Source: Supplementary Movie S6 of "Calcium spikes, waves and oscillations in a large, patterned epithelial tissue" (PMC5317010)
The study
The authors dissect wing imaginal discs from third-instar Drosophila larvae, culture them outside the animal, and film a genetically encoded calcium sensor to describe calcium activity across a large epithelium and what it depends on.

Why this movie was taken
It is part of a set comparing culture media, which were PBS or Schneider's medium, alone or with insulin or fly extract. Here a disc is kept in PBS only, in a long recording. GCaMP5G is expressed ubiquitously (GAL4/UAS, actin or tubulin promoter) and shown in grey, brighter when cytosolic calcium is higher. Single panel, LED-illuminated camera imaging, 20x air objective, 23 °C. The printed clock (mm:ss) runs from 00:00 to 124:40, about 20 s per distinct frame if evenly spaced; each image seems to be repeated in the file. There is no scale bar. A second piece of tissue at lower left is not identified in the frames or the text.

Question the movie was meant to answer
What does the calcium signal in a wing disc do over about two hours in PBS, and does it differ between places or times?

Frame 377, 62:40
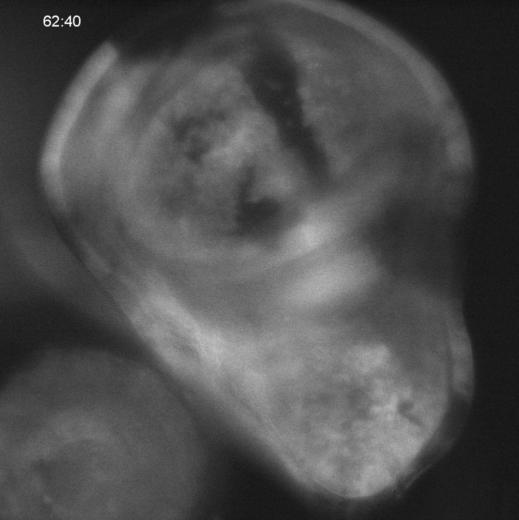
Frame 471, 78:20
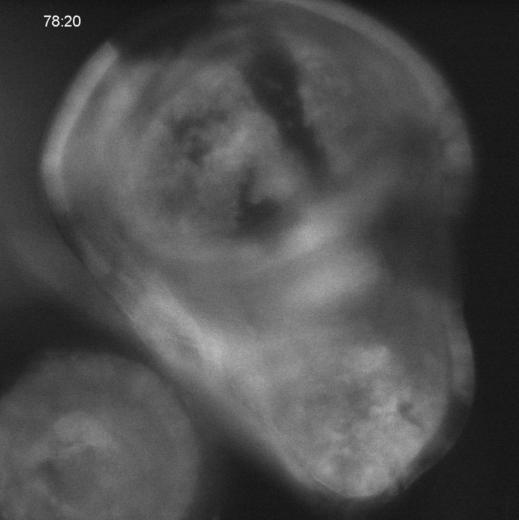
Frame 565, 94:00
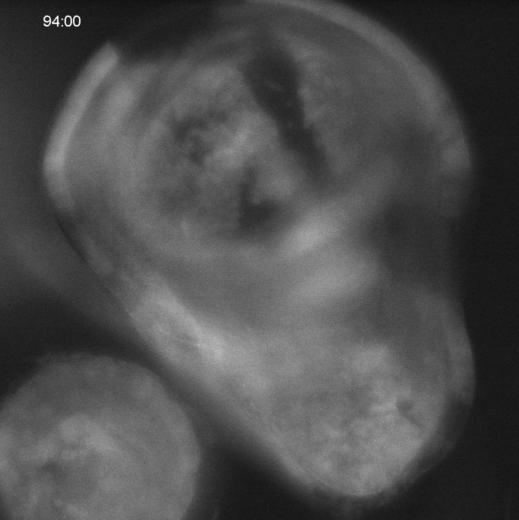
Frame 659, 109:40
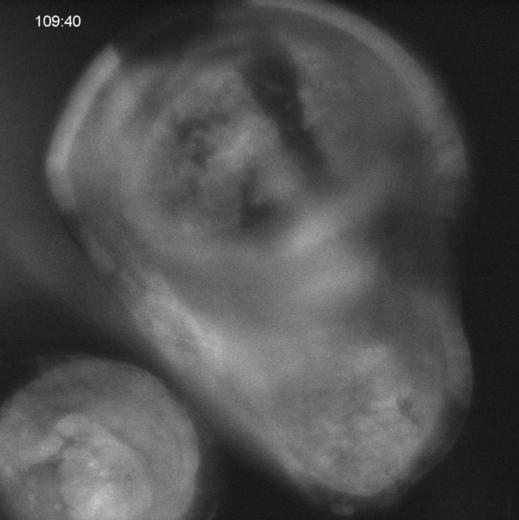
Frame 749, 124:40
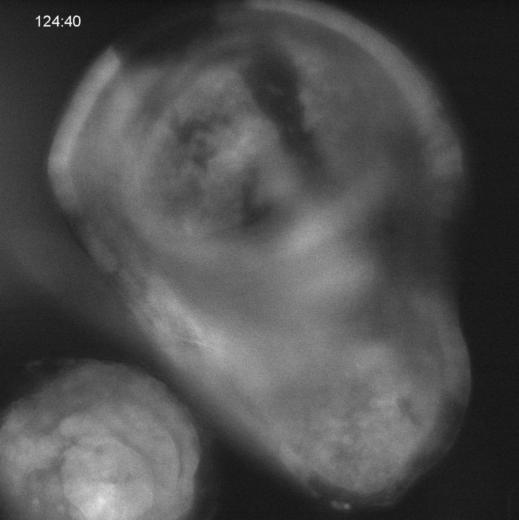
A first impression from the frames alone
The neighbouring tissue switches on late, spiking often after about 94 minutes in PBS alone. Seen: the neighbour gives almost no discrete event for about 90 minutes, then sharp spots flash at several sites, some more than once, up to about 123 minutes. Established: ER release and refilling can give repeated spikes in disc cells. Inference: the concentric folds suggest a leg disc, so disc types may differ in calcium excitability or in response to prolonged PBS. The background describes only the wing disc. The strongest alternative is that the tissue came into focus late, since its edge and folds sharpen over the same period and earlier spikes could have been blurred out.

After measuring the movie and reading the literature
Tissue beside wing disc flashes late in PBS
In one two-hour film that the paper cites as a fly wing disc with no calcium activity in plain saline, an unidentified tissue beside it shows no accepted flash before 91 minutes and then 25 flash-like spots at 19 places, only 9 of which clearly fade back; it also sharpens and brightens, so a true late start is likely but not proven.

No z-stack, reference dye or second long PBS film exists, so this rests on one neighbour in one movie.

Movie S6 is cited as a disc silent in PBS. Beside it, the neighbour yields no accepted event for 90 minutes, outside a masked corner of beads. From 91 to 124 minutes, 25 spots pass a strict cut, at 19 sites, 6 of them twice. The inverted movie gives 7, mostly at the same sites. Nine of the 25 return to within 40% of their starting level; fourteen leave a changed level or fall short of it. So I claim nine clean flashes at eight sites, one repeating, with the rest as candidates. Flashes at 94.7, 99 and 114 minutes are plain by eye. The wing disc's notum gives 18 spots against 0 inverted, from 23 minutes on, so the detector works and the wing disc was not silent either. The paper's trace from one pouch point (Fig. S3A) could not show this.

Was the neighbour only out of focus? Early texture matches late texture blurred by 3-4.5 px, and by 2 px at 70-90 minutes. At that last blur the late rate predicts 6.4 to 12.5 strict events at 70-90 minutes; none was seen. A more sensitive detector recovers 55-96% of inserted spikes at 3-4 px and found only one weak early blip. Light summed over the tissue rose 88% with slightly smaller area.

Against this, the strict detector has only 7-48% power before 70 minutes. If spiking cells were 2 px more blurred than the visible texture and dimmer, only about 1.8 events would be expected over 20-90 minutes. After 90 minutes the first two bins (3 and 5 events) agree with a constant rate seen through improving focus (3.8 and 6.6 expected); only the last, 17 against 9.9, exceeds it. About half of the sharpening runs in parallel with the event count. I put a real late rise at 60%.

Cause is untested. Brightening and rim withdrawal begin before the spots, which would fit stress or compaction. Leg-disc identity, a difference between disc types, and ER release are not supported by anything measured.

The other PBS figures cover about three minutes, except S4B', an averaged 33-minute wing-disc trace. The nearest known result is extract-free single-cell spikes in Grace's basal medium (PMC8601605). What is left as new is spiking in PBS in the film described as silent, and a possible late start in one tissue. In-focus stacks with a reference dye would settle it.

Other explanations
Late focus alone (about 28%). For: edge slope 2-2.5 early, over 7 late; texture rises with events; a layer 2 px worse in focus than the visible texture would be mostly missed by the strict detector; first spots are slightly wider (3.3-3.4 px, later mostly 2-3 px; overall r=-0.23 including one failed fit). Against: 0 seen against 6.4-12.5 expected at 70-90 min at the fitted blur; the sensitive detector still recovers 18-49% at 8 px and 11-34% at 10 px and found one weak blip only; 88% more integrated light.

Artefact or slow bright spots counted as spikes (about 10% for the set as a whole). For: 7 strict negatives, 14 spots that leave a changed level. Against: 9 clean returns, visible by eye at 94.7, 99 and 114 min; background flat; notum 18 to 0 in the same frames.

Moving beads (about 2% for the set): masked; the by-eye flashes appear in place.

Cause if the late rise is real (not a separate share): deterioration, compaction or stress in saline. Rim withdraws by tens of px, brightening starts at 60-70 min, dots appear outside the rim late. No viability marker, so untested. Tilt or tissue entering the cropped field may explain part of the brightening.

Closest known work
Nearest: PMC8601605 (opened, passages only): wing discs in Grace's basal medium with no agonist, 1 h, show single-cell calcium spikes in discs of all sizes. Same: extract-free spontaneous spikes in a disc epithelium. Differs: nutrient medium, wing pouch, no late onset.
PMC5317010 (source, opened): local spikes in Schneider's and in vivo; says none in PBS. Differs by medium.
PMC4980486 (opened, passages only): slow intercellular waves after mechanical stress or in WM1 medium with extract. Differs: tissue-wide waves.
PMC5042436 (title and abstract only): long-term disc culture; no calcium in what was read.
Left as new: spots in PBS, in a neighbour tissue and in the notum, in the film cited as silent; late start in one neighbour, unproven. Searches cover open PMC titles and abstracts only.

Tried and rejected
Left-edge flashes in the first 25 min: beads, masked. Edge width as focus measure: detected edge jumped between two rims; texture matching used. First injection test: one bad kernel, absolute amplitudes only; redone. Injected spikes are those already detected, so power is for spikes of that size only. My first wording that sharpening came mostly before the first spike was too strong: about half did. My first list of 26 became 25 after excluding the failed fit and the bottom rows. Spot-width trend: not decisive. S7a neighbour: too short, other medium.

